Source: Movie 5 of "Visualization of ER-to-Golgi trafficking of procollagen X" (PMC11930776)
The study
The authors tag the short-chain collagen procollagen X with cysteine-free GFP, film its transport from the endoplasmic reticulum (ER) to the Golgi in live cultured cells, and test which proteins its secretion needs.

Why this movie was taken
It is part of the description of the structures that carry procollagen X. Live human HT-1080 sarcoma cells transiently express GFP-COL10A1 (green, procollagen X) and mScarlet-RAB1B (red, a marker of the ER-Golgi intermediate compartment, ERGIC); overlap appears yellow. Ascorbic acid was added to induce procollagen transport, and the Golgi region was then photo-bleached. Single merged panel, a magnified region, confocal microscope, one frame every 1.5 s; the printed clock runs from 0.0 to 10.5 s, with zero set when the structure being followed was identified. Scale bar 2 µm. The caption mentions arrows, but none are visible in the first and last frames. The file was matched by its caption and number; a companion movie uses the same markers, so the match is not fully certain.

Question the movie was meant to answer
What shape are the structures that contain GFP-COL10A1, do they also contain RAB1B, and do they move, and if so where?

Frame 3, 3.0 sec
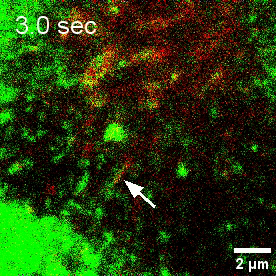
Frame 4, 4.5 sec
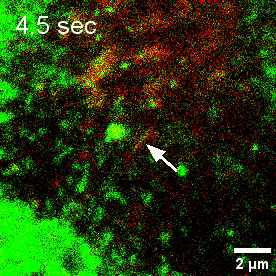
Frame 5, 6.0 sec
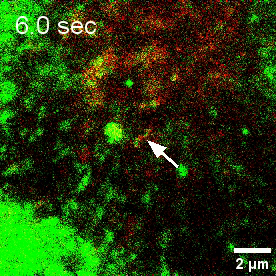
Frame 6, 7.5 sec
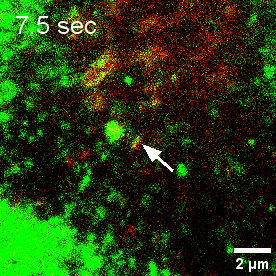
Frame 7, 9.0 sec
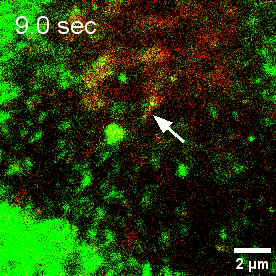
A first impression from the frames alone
The carrier stalls, slips back and compacts abreast of the large RAB1B-positive cargo body, then runs on. Seen: after steps of roughly 3 and 2 µm, the carrier stops at 4.5-6.0 s about 1.5 µm (centre to centre) from the large round body. By 7.5 s it has slipped back slightly, become shorter and shows clearer marker overlap. By 9.0 s it has run on about 2 µm. Known: stop-and-go motion is common for motor-driven carriers, and RAB1 recruits tethers. Inference: the stall may be a tether or brief contact with another RAB1B membrane rather than a random motor pause, and cargo could be exchanged there. Compaction alone would also raise brightness, and one pause beside one body could be coincidence.

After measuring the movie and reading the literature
Collagen carrier pauses, pulls in its front, continues
In one movie, a single tube-shaped carrier of procollagen X halts briefly on its way to the Golgi, draws its leading end back into a compact blob with no measurable change in signal, and then probably moves on, with no sign that it touches the large body nearby.

Procollagen X leaves the ER partly in tubes carrying RAB1B. This movie follows one tube, which the first reader saw stall beside a large round body, slip back, compact and run on. Everything below about the tube is one event, and the test that would link the stall to the body, many pauses against randomised positions, cannot be run.

The halt is real: after steps of about 3 and 2 µm the carrier moves only 0.1-0.2 µm between 4.5 and 6.0 s, with drift at most 0.2 pixel. Compaction is real: RAB1B length falls from about 1.9 µm to 0.9-1.6 µm, shorter at 4 of 4 thresholds.

The backward slip needs rewording. The front end withdraws by about 0.8 µm while the rear moves by at most 0.2 µm. Front GFP falls from 49 to 16 and rear GFP rises from 69 to 102; RAB1B does the same. Totals in a common corridor change by less than one null SD between 4.5 and 7.5 s, so the clearer overlap fits concentration of the same material; a change below about 40-50% would be missed. At 9.0 s the site is empty and a new signal lies about 2 µm on, so running on is likely but rests on one jump.

Contact with the body is not supported. The body does contain RAB1B. But its centre stays 1.4-1.7 µm from the carrier's, GFP drops to background between them, and the tube points past it. Against my reading, red facing the carrier is raised at 7.5 s, though this may be the carrier's own edge. In other movies, 4 of 5 carriers pause (8 of 32 steps), and 0 of 8 pauses lie within 2.5 µm of a detected large body. This shows that pausing needs no such body; it does not measure association, because three movies have no detected body and all five carriers are vesicles.

The best account is ordinary stop-and-go transport with the leading end retracting. A lapse in motor pulling is inferred; no motor, microtubule or exit-site marker was imaged.

The paper reports the tube and its RAB1B, but no pause or shape change in the passages read or Figs 1-5. Suppl. Fig. 4, which prints these frames, could not be opened. The behaviour is known in kind: RAB1 tubules extend, retract and pause, and intermediate-compartment elements move stop-and-go and elongate when they start to move. What is left is one example in a procollagen X tube.

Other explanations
1. Tether or brief contact with the RAB1B body (about 8%). For: the body truly contains RAB1B; the retracted blob ends nearest to it; red in the sector facing the carrier is raised in f6 (59, against a median of 34 and maximum of 53 elsewhere), though that sector may catch the carrier's edge; red in the gap is 33-55, not zero. Against: a GFP trough between them; GFP in that sector is within the range of other sectors (61, maximum 78); the tube points past the body; no detectable change in total; in movie 1 a carrier is caught 1.44 and 0.94 µm from large GFP bodies during steps of 2.7-3.6 µm, RAB1B status unknown, and a halt under 1.5 s would be missed.

2. Stop at an unseen site such as an ER exit site or microtubule crossing. Part of the best explanation and not separable here; stop-and-go from exit site to exit site is published.

3. Tilt or partial loss from the focal plane (about 8%). For: one optical plane. Against: totals do not fall and the rear brightens in both channels. Tilt without loss is not excluded.

4. Mistaken identity across frames (about 5%). For: the 2 µm jump f6 to f7, beside an existing patch that also brightens in f7 (136 against 92-114). Against: the old site empties in the frame where the new signal appears.

5. Noise, drift or display artefact (about 1%). Against: drift at most 0.2 px, arrows masked, shortening at 4 of 4 thresholds and front loss in both channels many SE wide.

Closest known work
Nearest: PMC8750537 (opened by passages). RAB1-positive tubules align along microtubules and extend and retract; pauses are scored (at or below 0.55 µm/s) against tubule length; its introduction says elements move stop-and-go and stop at multiple stationary elements. Same: RAB1 tube, pause, retraction. Differs: no procollagen; the extension/retraction shown is of tubules under Arp2/3 inhibition; retraction during a pause not found in the passages read.

PMC6182704 (review, opened by passages): saltatory stop-and-go movement from exit site to exit site, elements that become elongated as they start to move, relatively stationary vacuoles, and a bolus sliding along a tubule. Same behaviour in general terms, including early procollagen carrier work it cites.

PMC4021352 (opened by passages): motors set carrier motility and shape; speeds 0.2-3.1 µm/s include the roughly 1.3-2.3 µm/s here.

PMC7390636 (opened by passages): Rab1-dependent carriers; no matching pause found in the passages read.

PMC10511052 (opened by passages): procollagen IV in the same cell line; RAB1 tubules lack that cargo; it cites the ERGIC as a possible stationary sorting station.

Left as new: one example of front retraction during a pause in a tube carrying procollagen X and RAB1B. Not opened: Hirata 2022 (procollagen III tubes), which may show similar tubes.

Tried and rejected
Aperture sum for f2: dropped, bright ER corrupts the background. Bridge between body and carrier: no GFP bridge; red in the facing sector is the highest in f6, which goes against my reading but cannot be separated from the carrier's edge. Rise of body RAB1B during the pause (69-90, irregular): not distinguishable from frame scatter. GFP bleed-through as the body's red: rejected. Drift and duplicated frames: rejected. First GFP null (SD 6.5k, included ER) was too loose and was replaced by a quiet-area frame-difference null (SD 2.2k). Pause positions against randomised positions: cannot be run on one event. Faster volumes, tether depletion: not available. Searches 21-23, 29-31 and 36 showed no paper on a procollagen carrier pausing and compacting beside a RAB1 body.

